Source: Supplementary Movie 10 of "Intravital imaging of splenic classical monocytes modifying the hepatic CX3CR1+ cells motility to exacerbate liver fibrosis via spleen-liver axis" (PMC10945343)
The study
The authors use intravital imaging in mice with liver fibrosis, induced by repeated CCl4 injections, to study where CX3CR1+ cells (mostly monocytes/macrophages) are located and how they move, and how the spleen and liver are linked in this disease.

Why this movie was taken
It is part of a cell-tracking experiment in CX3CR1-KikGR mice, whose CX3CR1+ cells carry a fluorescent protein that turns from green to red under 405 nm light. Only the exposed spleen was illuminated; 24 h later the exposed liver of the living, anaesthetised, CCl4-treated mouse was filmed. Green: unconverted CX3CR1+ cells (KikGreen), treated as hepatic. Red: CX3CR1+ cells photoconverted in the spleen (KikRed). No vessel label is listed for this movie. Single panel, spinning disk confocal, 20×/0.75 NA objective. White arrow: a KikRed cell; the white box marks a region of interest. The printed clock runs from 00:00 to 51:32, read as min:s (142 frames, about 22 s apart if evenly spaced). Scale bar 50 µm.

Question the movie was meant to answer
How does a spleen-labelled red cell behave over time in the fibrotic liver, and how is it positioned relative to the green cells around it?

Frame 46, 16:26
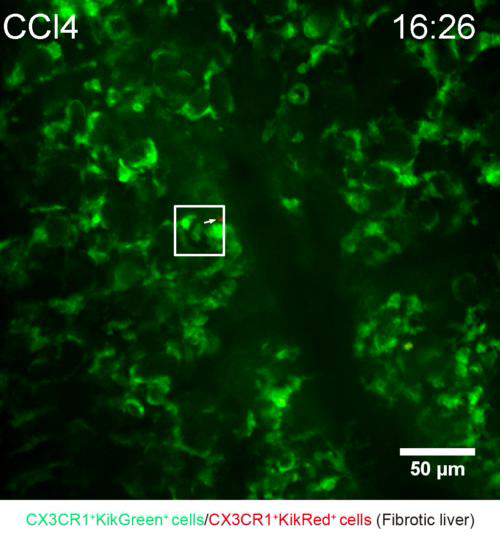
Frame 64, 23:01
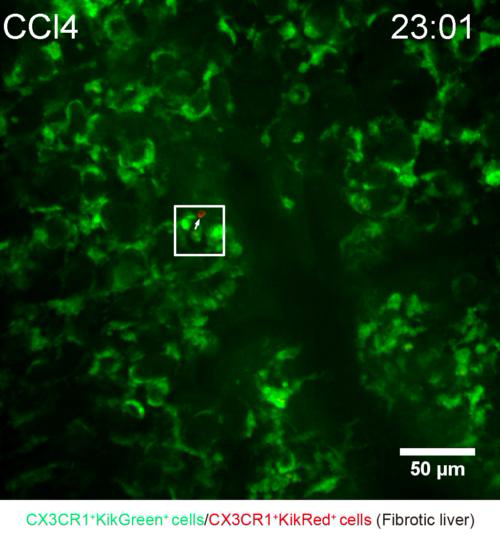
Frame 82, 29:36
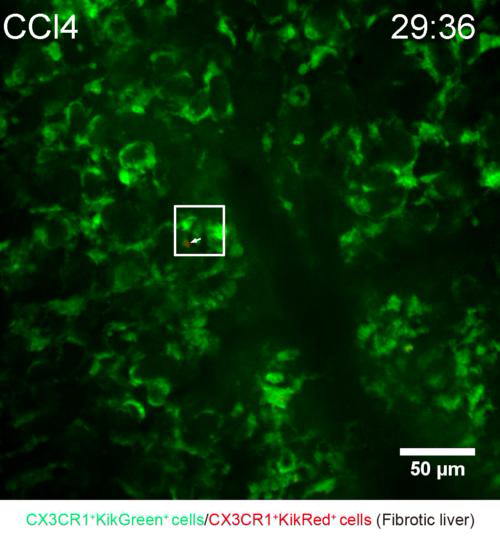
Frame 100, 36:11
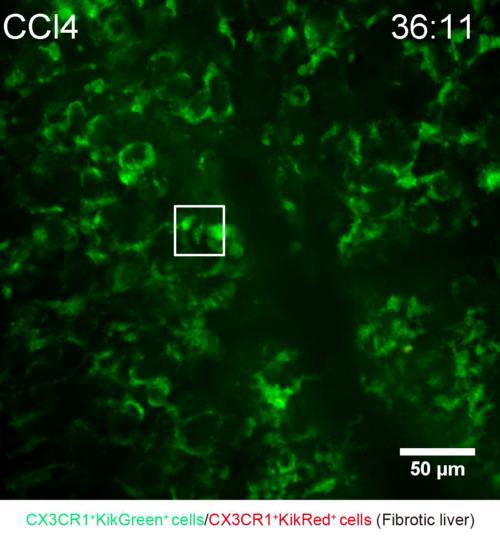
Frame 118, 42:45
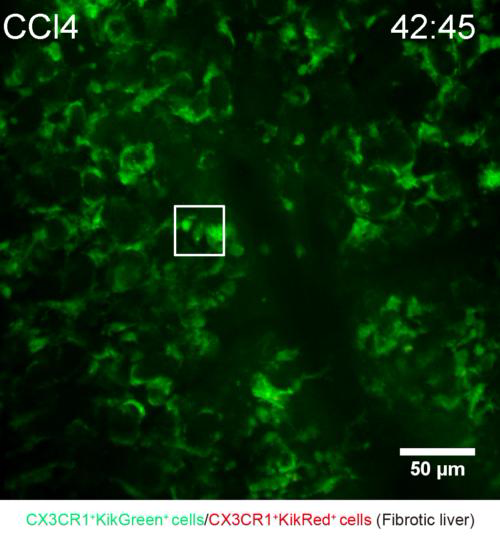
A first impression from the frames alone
A macrophage arc closes into a ring around one hepatocyte-sized space. Frames: an open arc (frames 1-49) thins and extends across its gap from about frames 53-57, runs most of the way round by 73-82 and is closed near 97. A bright rounded body stays at its side. Other crescents, such as one away from the band, remain open throughout, so closure is selective. Established: crown-like macrophage rings around dying fat-laden hepatocytes are known. Inference: this may be live assembly of such an enclosure within about 15 min. A slow focus change could also reveal an already closed shell.

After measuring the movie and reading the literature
A liver macrophage arc becomes a near-closed ring
In one place in one movie of a living scarred mouse liver, a crescent of green immune cells around a small dark round space gained most of its missing side within about a minute, but a single imaging plane cannot show whether a shell was built then or an existing one slid into view.

What cannot be tested comes first: there is no z-stack, no second cell label and no death, lipid or nuclear marker. This is one event in one of six movies, seen in one plane. The change in shape is secure; its cause is not.

A green crescent hugs a dark rounded space for the first 28 minutes, its upper left side missing. Between frames 77 and 82 most of that side lights up, in a sweep from the top to the left. The rim signal there never exceeds 83 grey levels in frames 1-76 and never falls below 97 in frames 80-142. The result is a near-ring: coverage rises from about 245° to 312-360°, with a dim notch at the top.

The first reader's timing and size need correcting. The faint rim at frames 54-58 arrives with a shift of the whole field and fades. The inner space is about 12 µm wide, 17 µm between rim peaks, small for a whole hepatocyte.

A global focus change is not the cause: neighbouring tissue stays as similar as usual from frame to frame during the event, and nine earlier frames with matched neighbours lack the rim. A local vertical movement is not excluded. Haze over the space in frames 62-76 and the earlier glimpse of a rim suggest that part of a shell may already have lain out of plane. Many tissue tiles moved 1-4 pixels over the movie. The apparent speed, about 15 µm/min, is about ten times the paper's mean process velocity (1.42 µm/min), which fits a sheet entering the plane better than an edge creeping round.

I give active wrapping about 50% and a shell moving into view about 37%. Selectivity is not shown: one comparison crescent stayed open, but the scan found a site that opened by more than this one closed, and a cruder detector gave 21 candidates.

None of the five other movies gave a second closure, but only two regions were examined closely; a closed ring in S1 and an incomplete one in S2 were stable. Oil panels have almost no rings and also few green cells.

The parts of the paper I looked at do not mention this. Fig. 6L enlarges only the boxed red cell; Figs 3 and S5 treat process motion. Fig. S18 remained unopened at the call limit. Macrophage crowns round fatty hepatocytes are established in fixed tissue (PMC3859576), and live crown formation is reported in fat (abstract). What is left is one live example of a known arrangement with abrupt timing.

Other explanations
1. A shell already present, wholly or partly, moved locally into the plane by a few µm of target or cell motion (about 37%). For: faint early rim tied to a field shift, haze, fast apparent sweep, slow tissue motion. Against: neighbours steady at frames 76-83; focus-matched earlier frames lack the rim (n=9 frames before). Needs a z-stack; cannot be run.

2. A second green cell crawled round the gap (about 10%). The lower bright body makes it possible; one colour cannot separate cells.

3. Global focus or breathing jump (about 3%). Jumps occur at frames 48-50, 54-56, 68-70, 83-85 and 88-90, not at 77-82, and the ring persists across the later ones.

4. Bleaching, display scaling or splicing (below 1%). The field dims (p90 109 to 71) while the rim brightens; no repeated frames in the difference series.

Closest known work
Nearest paper opened: PMC3859576 (keyword passages). Hepatic crown-like structures: CD11c+ macrophages surround fat-laden hepatocytes, linked to fibrosis. Same: ring geometry in diseased liver. Differs: fixed tissue, steatohepatitis, no live assembly. Left as new: one live, single-plane example in CCl4 liver, with its timing.

PMC10378165 (opened, passages): monocyte-derived macrophages encapsulate necrotic liver lesions; lesion scale over days, ConA.
PMC7797696 (opened, passages): intravital steatohepatitis imaging; iNKT cells engulf lipid in about 15 min; different cells and target.
PMC8179930 (abstract only): live imaging of crown formation around laser-killed adipocytes; closest dynamic precedent, in fat.
PMC3107209 (abstract only): Kupffer cells remove apoptotic hepatocytes.
PMC6328554 (abstract only): live macrophage recruitment to damaged zebrafish liver.
PMC13459755 (abstract only): review of hepatic crowns as shell-like macrophage aggregates.

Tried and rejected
- Gradual closure from frame 53: rejected; the early rim tracks a field shift and the lasting step is frames 77-82.
- Global focus change at 77-82: rejected.
- Selective closure: not established. One control crescent stayed open, but one site opened by more than this one closed and the crude scan gave 21 candidates.
- Small ring at (299,95) as a stable control: failed; its coverage fell from 251° to 16-36° at a fixed threshold, showing that coverage at fixed threshold is sensitive to dimming, which acts against our rise.
- Automated lumen area: failed, leaked outside the ring.
- Inner narrowing from 12 to 10 µm: within a few half-pixels' accuracy, not claimed as shrinkage.
- Link to the red cell: maximum red in the ring box 35-61 throughout; the marked red cell was not measured with the same box, so this is visual absence plus a low reading.
- Wide scan in a check gave no output; replaced by a check.

